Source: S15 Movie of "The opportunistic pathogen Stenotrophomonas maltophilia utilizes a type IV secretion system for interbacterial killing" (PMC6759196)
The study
The authors mix S. maltophilia K279a, an opportunistic pathogen, with other bacteria and test whether its chromosomal VirB/VirD4 type IV secretion system (T4SS) plays a part in competition between species. They compare wild-type S. maltophilia with a deletion mutant, ΔvirD4, which lacks the ATPase coupling protein that recognises T4SS substrates and directs them for secretion.

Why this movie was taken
It is the ΔvirD4 (T4SS-deficient) half of a pair of movies with Klebsiella pneumoniae; the other half uses wild-type S. maltophilia. Single panel: phase contrast overlaid with red fluorescence. K. pneumoniae expresses red fluorescent protein (RFP, red); S. maltophilia ΔvirD4 has no fluorescent label stated and should be the dark cells. The mixed cells are pressed between an agar slab and a cover glass, at 37°C. One image every 10 min, from 00:00 to 03:00 (hours:minutes). Scale bar 5 µm.

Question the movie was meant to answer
What happens to K. pneumoniae cells, in contact or not with S. maltophilia lacking VirD4, over time; do they grow, stop growing or lyse?

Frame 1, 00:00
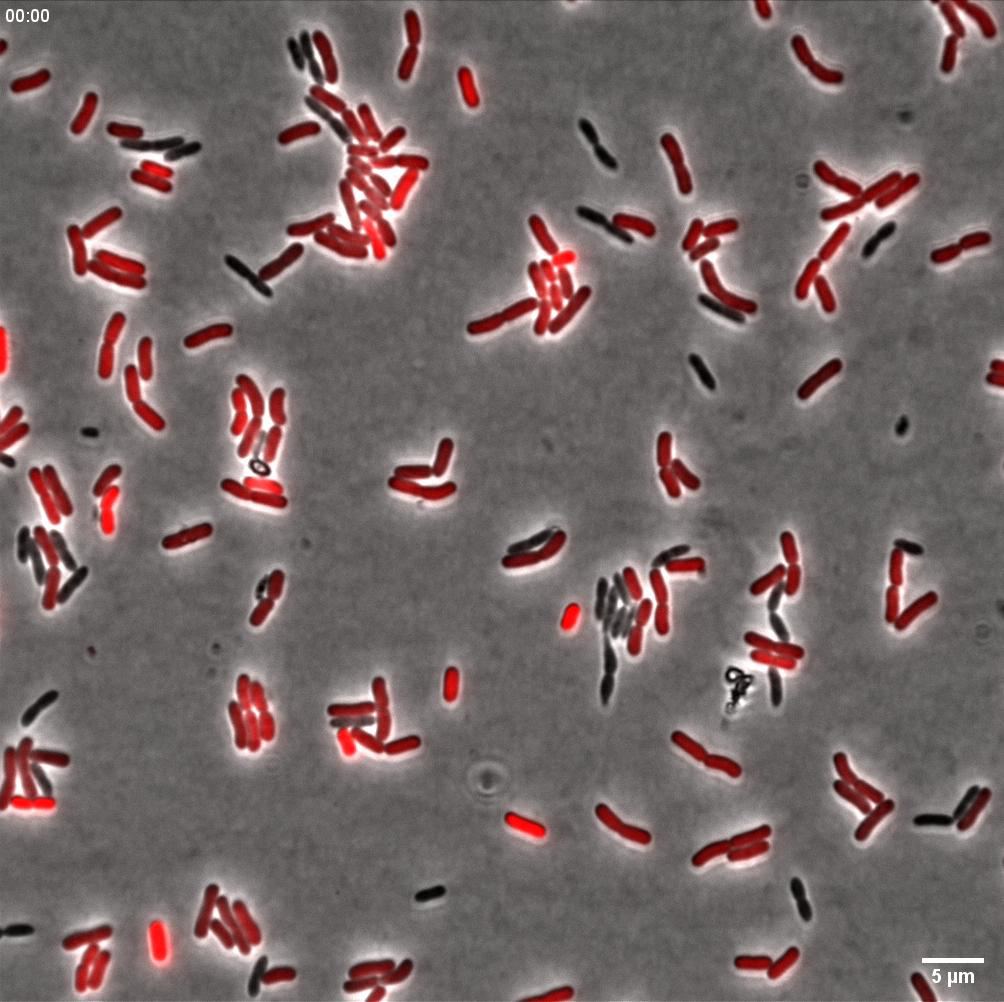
Two Gram-negative rods share a thin layer under agar, held nearly still, so each cell grows where it lies and keeps its neighbours. Klebsiella pneumoniae carries cytoplasmic RFP; the thinner, unlabelled rods should be Stenotrophomonas maltophilia ΔvirD4. A VirB/VirD4 T4SS normally works by contact: VirD4 recognises effector proteins and feeds them into the VirB channel, which crosses the cell envelope. In related bacteria such as Xanthomonas, these effectors include toxins that attack a neighbour's envelope, while immunity proteins protect the producer [PMC10933484]. Without VirD4, effectors should not be delivered, so the movie tests whether touching S. maltophilia still harms K. pneumoniae. A lysing cell would lose its RFP and its phase-dark cytoplasm together.

At the start, K. pneumoniae outnumbers the mutant and looks intact, with smooth, dense, RFP-filled rods. Many lie end to end or are pinched at mid-cell, as expected of a dividing population, though one frame cannot prove growth. Some touch mutant cells side by side or pole to pole, while others sit alone or only with kin, giving an internal comparison. A few short rods hold much more RFP, probably from uneven expression or slow growth that dilutes it less. In one K. pneumoniae group a pale, unlabelled rod lies against a small dark-rimmed ring. The rod is probably a mutant cell washed out by its neighbours' halos, and the ring, like those in a clump of debris elsewhere, is probably not a cell, so neither is good evidence of an earlier lysis.

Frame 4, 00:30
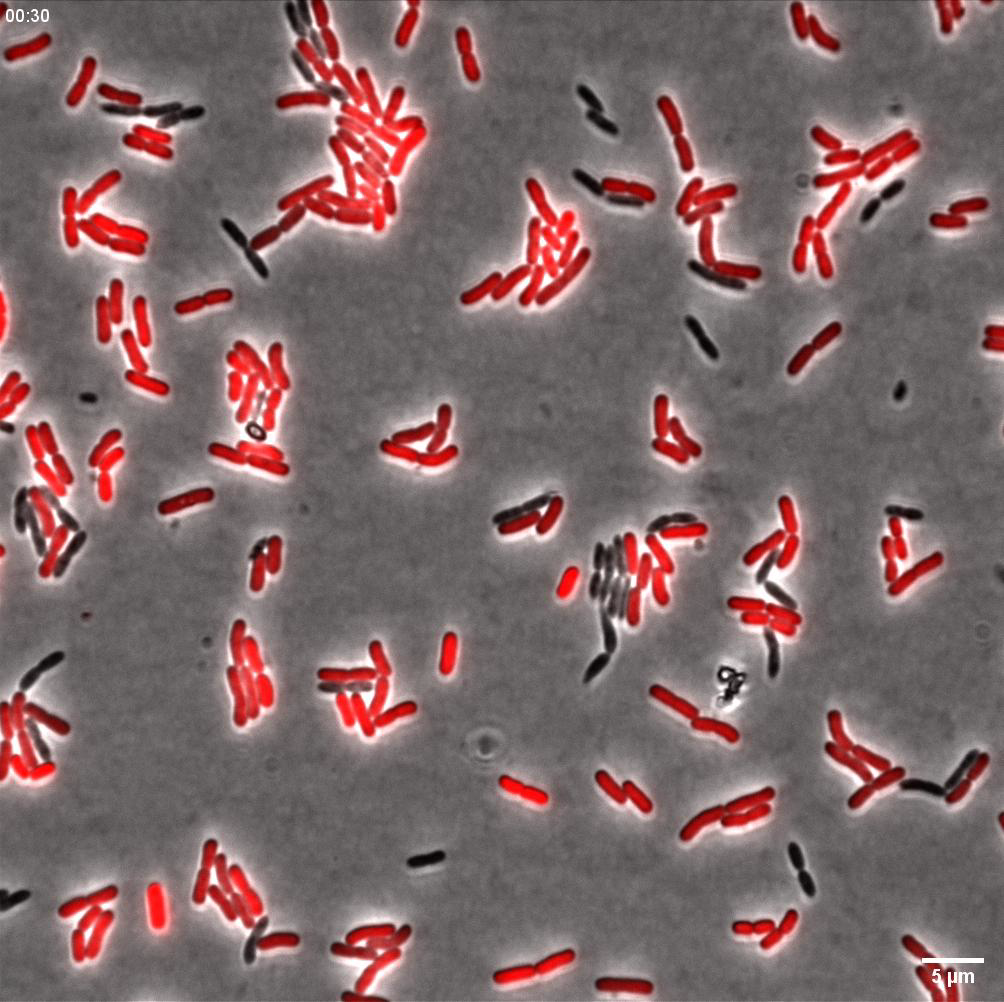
Klebsiella pneumoniae is growing and dividing whether or not it touches the mutant, so contact alone has not stopped it so far. Isolated rods lengthen and pinch at mid-cell, and bent pairs separate and slide alongside each other. The same happens in contact: a rod lying along a mutant cell has split into two daughters, and one touching a mutant by its pole has lengthened and constricted. No K. pneumoniae cell visibly lyses. This fits a lack of effector delivery, but 30 min may be too short to reveal slow killing.

Most dim cells gain RFP, so its synthesis and maturation probably outpace dilution by growth. Two of the brightest rods are now pinched at mid-cell while others stay undivided, so high RFP does not simply mark arrest.

S. maltophilia also constricts and separates, so the mutant is alive, and growth has brought one of its cells into new contact with K. pneumoniae. The dark-rimmed ring stays exactly as it was, as debris would, and the pale unlabelled rod beside it keeps its place among lengthening K. pneumoniae.

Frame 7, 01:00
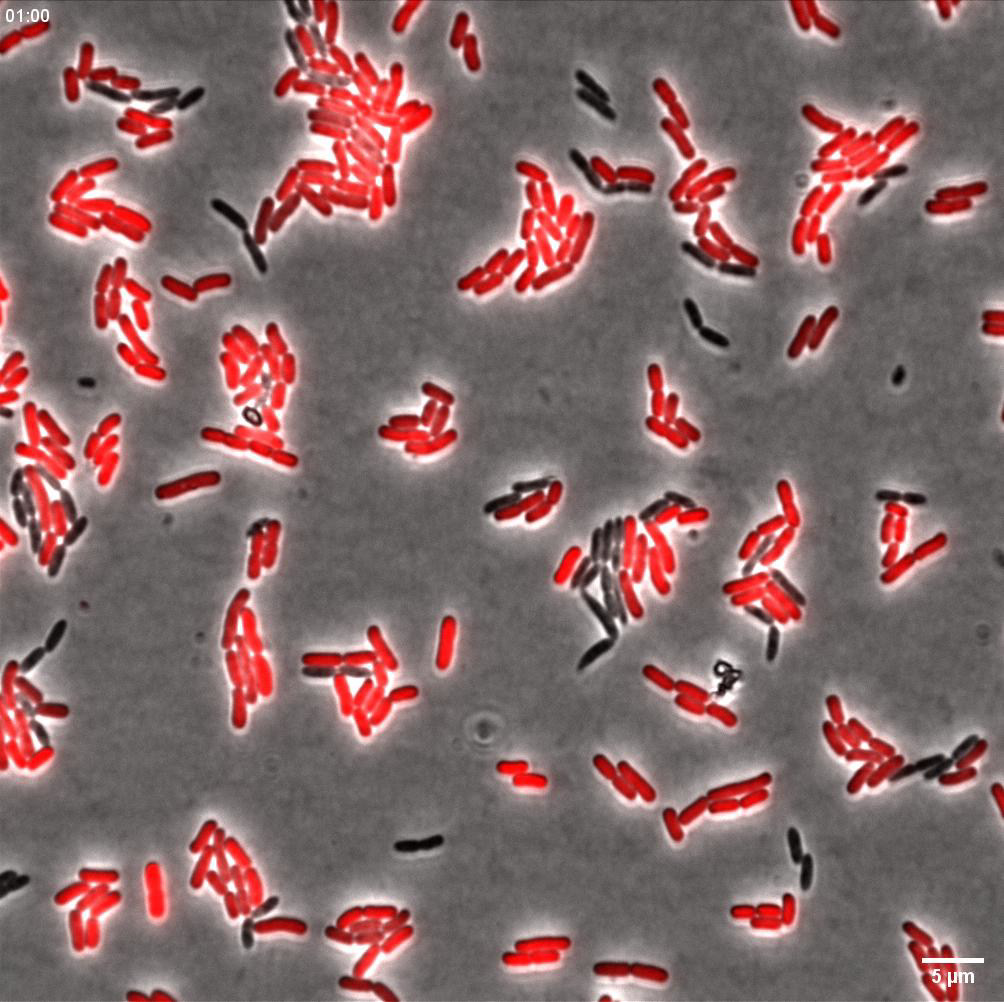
Klebsiella pneumoniae goes through another round of division, and cells touching the mutant keep taking part. A rod pair lying between two S. maltophilia cells has separated, and others alongside mutant cells have lengthened and divided again, much like kin-only groups. Some isolated pinched pairs fold side by side within about 10 min, while another opens only into a wide V. Probably the last shared wall at the septum gives way quickly and growth pressure swings the daughters apart, by an amount that depends on how the wall tears and how firmly the agar holds them. No K. pneumoniae visibly loses RFP or shape; crowded cells look pale in phase because of overlapping halos, but they keep their RFP. An hour of contact without lysis fits absent effector delivery, though the wild-type comparison is needed to credit VirD4.

The brightest rods vary: one pair has separated, while a few single rods, short at the start, lengthen without yet dividing, so they are growing rather than arrested. S. maltophilia also lengthens and separates, but appears to multiply more slowly, and two very short cells, possibly dormant or dead, hardly change.

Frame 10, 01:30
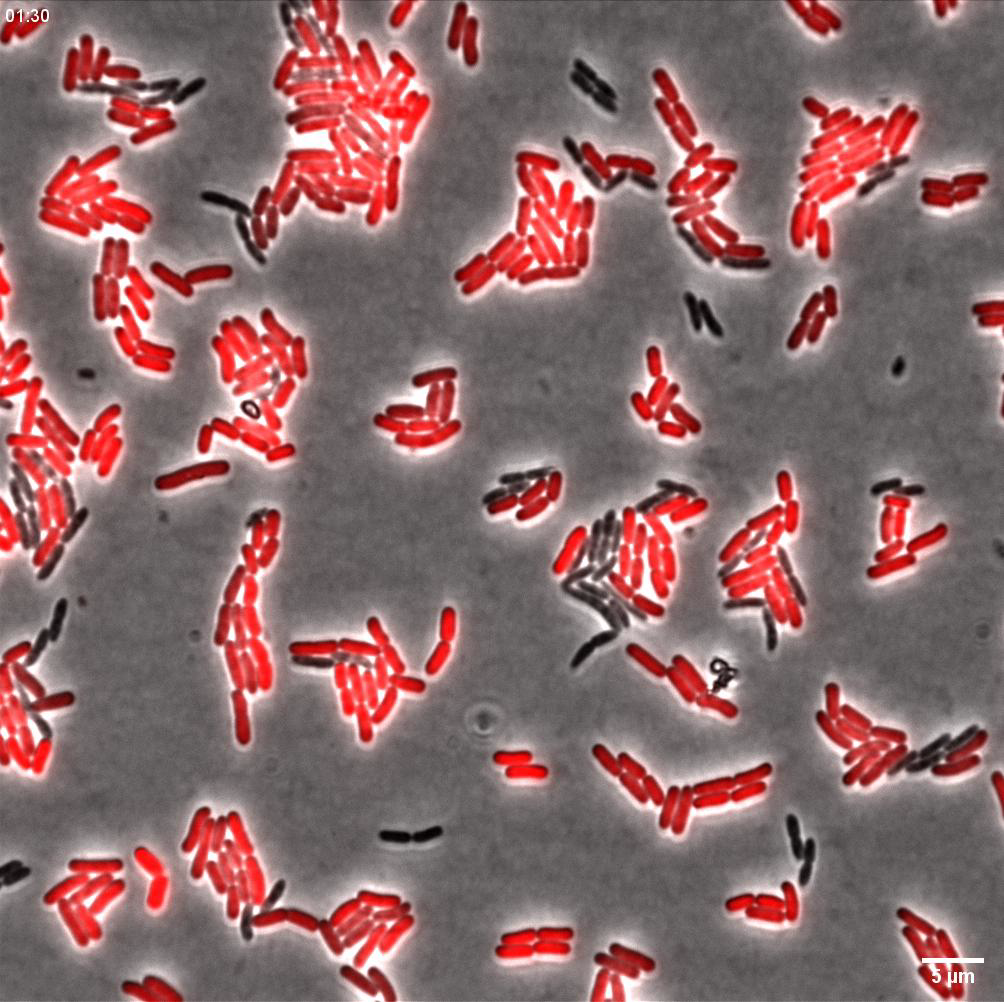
Klebsiella pneumoniae keeps growing and dividing against the mutant, with no visible lysis after 90 min. Beside the largest S. maltophilia cluster, a rod pressed along mutant cells constricts and becomes two RFP-filled daughters, and a bright neighbour touching the same cluster lengthens and keeps its RFP. A cell that divides during contact must still be building wall and septum, so its envelope is probably not under serious attack, as expected if undelivered effectors stay inside the mutant. Over this half hour K. pneumoniae gains about 23–28% in area in groups that include mutant cells and about 24–34% in kin-only groups, so contact carries no obvious growth cost.

Two of the bright isolated rods that had only been lengthening now divide, so high RFP did not mark arrest. A separated bright pair and one long, undivided isolated rod each add nearly 20% without dividing, so the slightly slower growers here are not the cells touching the mutant. RFP per cell crests at about 01:10 and then begins to slip, as growth starts to outrun its production.

One bent K. pneumoniae pair closes only gradually. S. maltophilia sisters fold alongside each other too, and the mutant cluster slowly enlarges. Expanding groups are meeting, creating more contacts.

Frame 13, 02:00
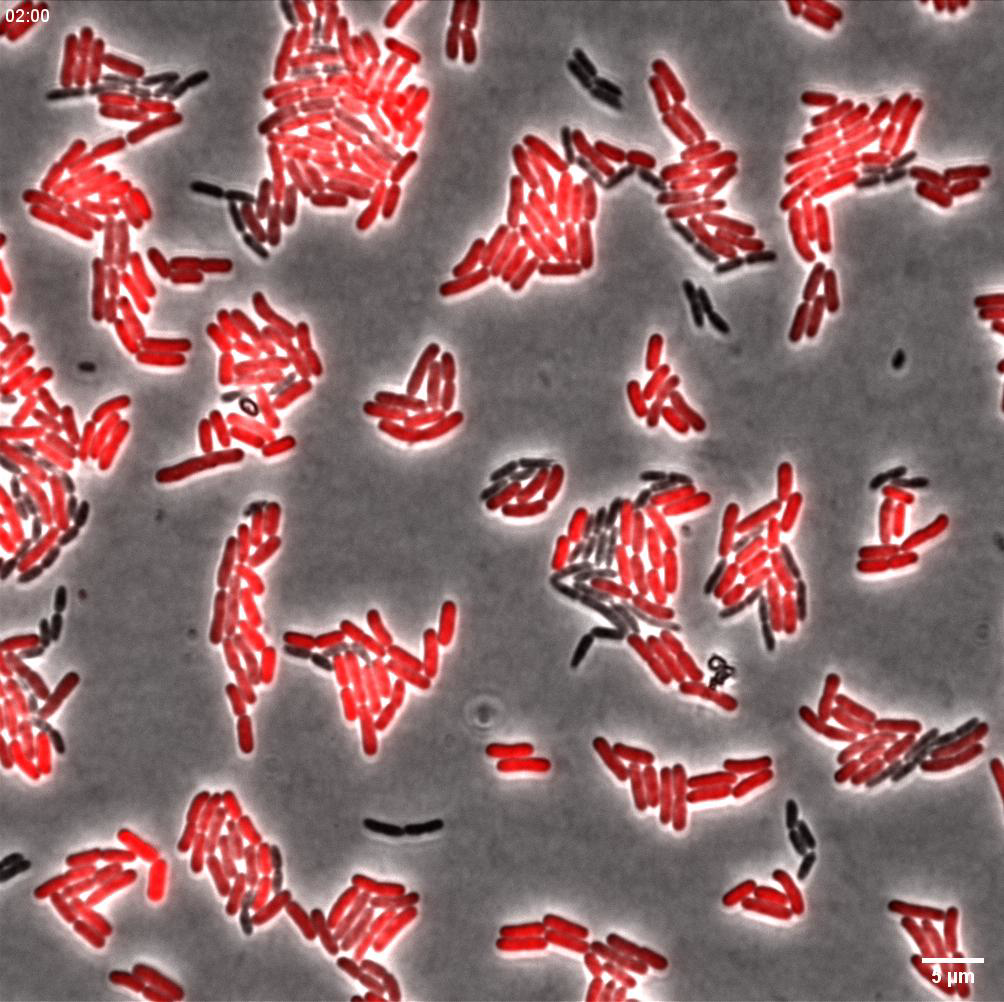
Klebsiella pneumoniae keeps multiplying against the mutant, and cells in long contact complete further divisions. The bright rod beside the largest S. maltophilia cluster, which had only been lengthening, is now two RFP-filled cells. A bent pair has become four cells through staggered divisions while meeting only kin, so contact does not visibly separate growing from non-growing cells. No K. pneumoniae lyses at two hours.

RFP looks weaker in several groups, so the early gain is no longer general. Kin-only cells dim too and stay dense and intact, and the total RFP of a group still rises while its area rises faster. Dilution by growth, with RFP production falling behind, is therefore likelier than leakage; bleaching or oxygen-limited maturation in crowded groups may add to it.

The long rod lengthens again without dividing, to about 7.4 µm, and now touches kin. The bright pair grows by about a quarter, close to the general pace. S. maltophilia also grows and divides; an unlabelled cell emerging beside the dark-rimmed ring is probably a daughter of the mutant rod that lay in that group from the start, not a K. pneumoniae losing RFP. Growth closes a gap in the largest K. pneumoniae group and brings another group against mutant cells.

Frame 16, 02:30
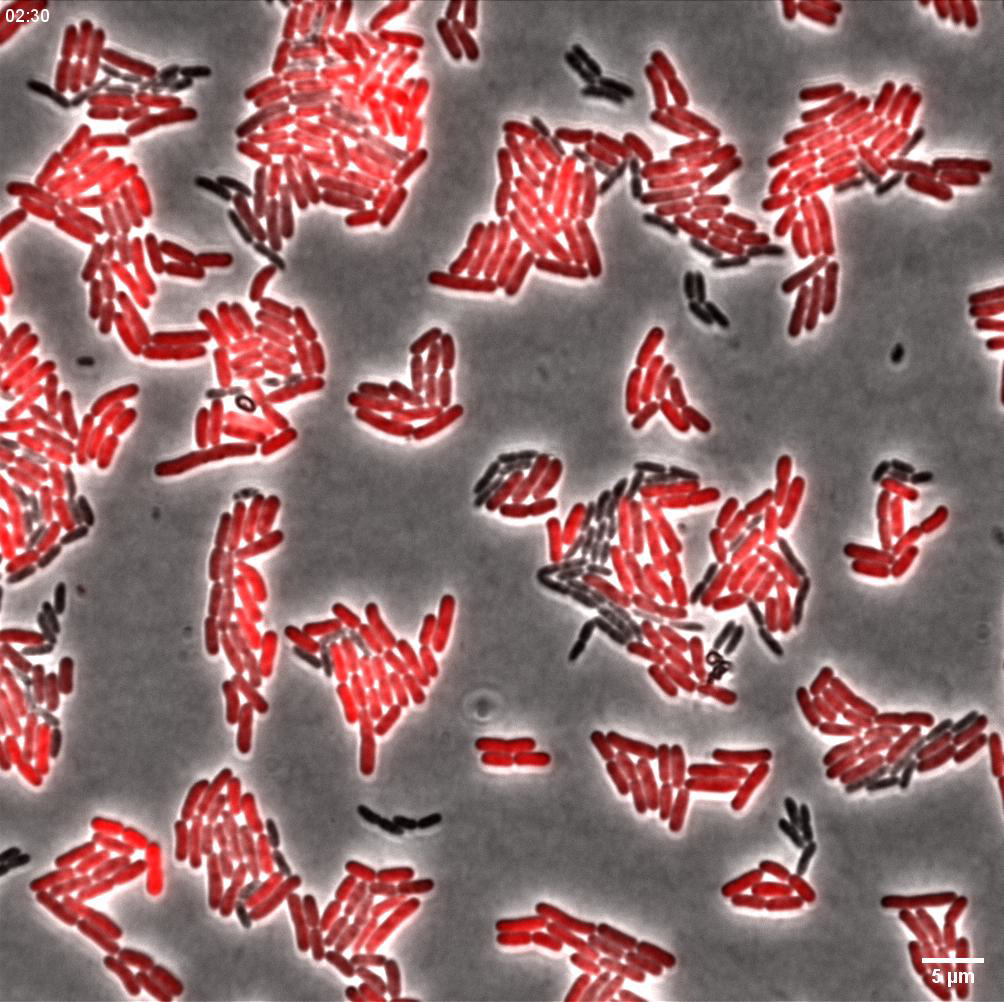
Klebsiella pneumoniae keeps growing against the mutant, with no visible lysis at 2.5 h, extending the evidence that contact without VirD4 is not rapidly lethal. In the small group wrapped by an arc of S. maltophilia, its rods stay dense and RFP-filled and gain about a third in area as the arc fills with more cells. Beside the largest mutant cluster, the recently separated bright sisters slide alongside each other.

The bright isolated pair, which has lengthened steadily, now pinches at mid-cell in both cells and is about to become four. The long rod reaches about 8 µm without clearly dividing, perhaps from a septation defect, though it also grows more slowly than most.

RFP weakens further even in small, isolated groups, making crowding-limited oxygen a less likely sole cause. In one kin-only group the total RFP rises only about a tenth while area rises by almost a third, so dilution fits best, with slowed synthesis or some bleaching behind the small gain.

An isolated S. maltophilia pair becomes a bent chain of about four cells. A mutant rod at a group's edge divides, and its daughters fold into a pair in the gap between groups. Growth joins colonies and brings a curved K. pneumoniae cell against a mutant's pole.

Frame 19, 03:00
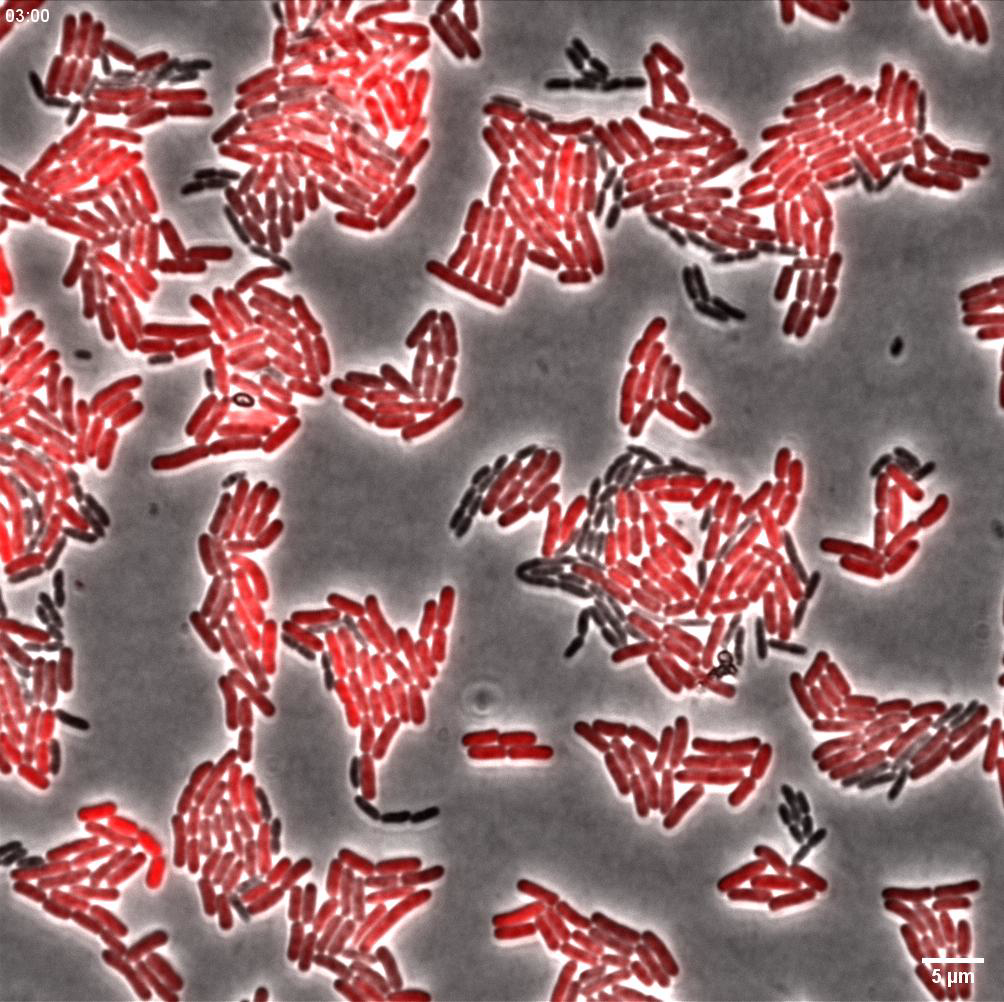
Klebsiella pneumoniae keeps growing and dividing beside the mutant to the end, and no cell visibly lyses in three hours. In the group bordered by the S. maltophilia arc, its rods multiply while the mutant cells extend past it as a double column. The largest mixed group merges with its neighbour, trapping more K. pneumoniae against mutant cells, yet these stay dense and RFP-filled. In this last half hour groups with mutant neighbours still gain about 22–32% in area, no less than kin-only groups. This fits toxins remaining undelivered without VirD4, but only the wild-type movie can tie survival to VirD4.

The long rod splits at mid-cell at about 02:40, weakening my idea of a septation defect, and a very bright rod becomes a bent pair. RFP per cell is back near its starting level without loss of cell shape, while total RFP still creeps up, so dilution by growth explains the dimming better than leakage.

S. maltophilia also thrives: one chain reaches a K. pneumoniae group and a cell lies along its tip, and cells of another clump swing into a line within one 10-min interval. The two short, inert cells remain unchanged, probably dormant or dead.

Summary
*Klebsiella pneumoniae* and *Stenotrophomonas maltophilia* ΔvirD4 grow as a confined monolayer, so division itself builds colonies and brings the two species together. The VirB/VirD4 T4SS normally needs VirD4 to pass effectors to its channel. Without it, toxins should stay inside the mutant.

At 00:00, RFP-filled *K. pneumoniae* rods lie alone, with kin or against mutant cells. By 00:30–01:00, cells in all three settings lengthen and divide, and most gain RFP. By 01:30, rods pressed along mutant clusters are still dividing, and several bright rods that started short have divided. RFP per cell crests near 01:10 and from 02:00 is visibly weaker in many groups, without loss of cell shape. Between 02:30 and 03:00, groups merge and enclose *K. pneumoniae* beside mutant cells, yet those cells stay dense and RFP-filled. The mutant multiplies too: some isolated single cells become chains or clumps of about four, though *K. pneumoniae* often gains cells faster. I saw no *K. pneumoniae* cell lyse.

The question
*K. pneumoniae* grows and divides, whether or not it touches *S. maltophilia* ΔvirD4, and does not visibly lyse or generally stop growing. For this mutant, the movie answers clearly. The frames at 00:00, 01:30 and 03:00 show it best: *K. pneumoniae* beside the largest mutant cluster and within the *S. maltophilia* arc multiplies, while isolated groups do the same. From 01:00 to 03:00 its area doubles in about 73–92 min in four groups that include mutant cells and about 81–103 min in four kin-only groups, so there is no sign of a growth penalty. With so few groups, and not every cell in a mixed group touching a mutant, a small one remains possible, and images 10 min apart may miss cells hidden in crowded groups. In the wild-type half of the pair, many *K. pneumoniae* beside *S. maltophilia* lose RFP and dense body within one 10-min interval, leaving at most a pale remnant; none was seen to do so here. That contrast supports a VirD4-dependent T4SS attack; a complemented mutant would be needed to pin it to VirD4.

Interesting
1. *K. pneumoniae* cells vary in when they divide. Several bright rods divide late, but they began short (about 2–3.5 µm) and kept lengthening, so they may simply have had further to grow. One rod reaches about 8 µm before splitting near 02:40, only doubling its length in 150 min while whole groups nearly triple in area. Slow exit from lag or delayed septation could explain it. The variation is clear; the cause is a guess. Single-cell growth tracking with an FtsZ reporter would test it.

2. *K. pneumoniae* RFP per cell rises by about 40% until about 01:10, then falls back almost to its starting level while cells stay intact. Total RFP per group keeps rising, more slowly than area, so growth dilutes it. Late maturation may explain the rise, and bleaching or reduced synthesis as nutrients or oxygen run down may explain the lagging production. I am confident of the trend and of dilution, not of why production lags. Varying the illumination and using a second reporter would separate these.

3. *S. maltophilia* ΔvirD4 survives being enclosed by *K. pneumoniae* and keeps dividing, often as columns along group borders. So *K. pneumoniae* shows no strong counterattack here, and growth pressure probably aligns the mutant cells. I am fairly sure of survival and less sure of the mechanics. Growing the mutant alone and labelling both species would test for a growth cost and allow alignment to be measured.

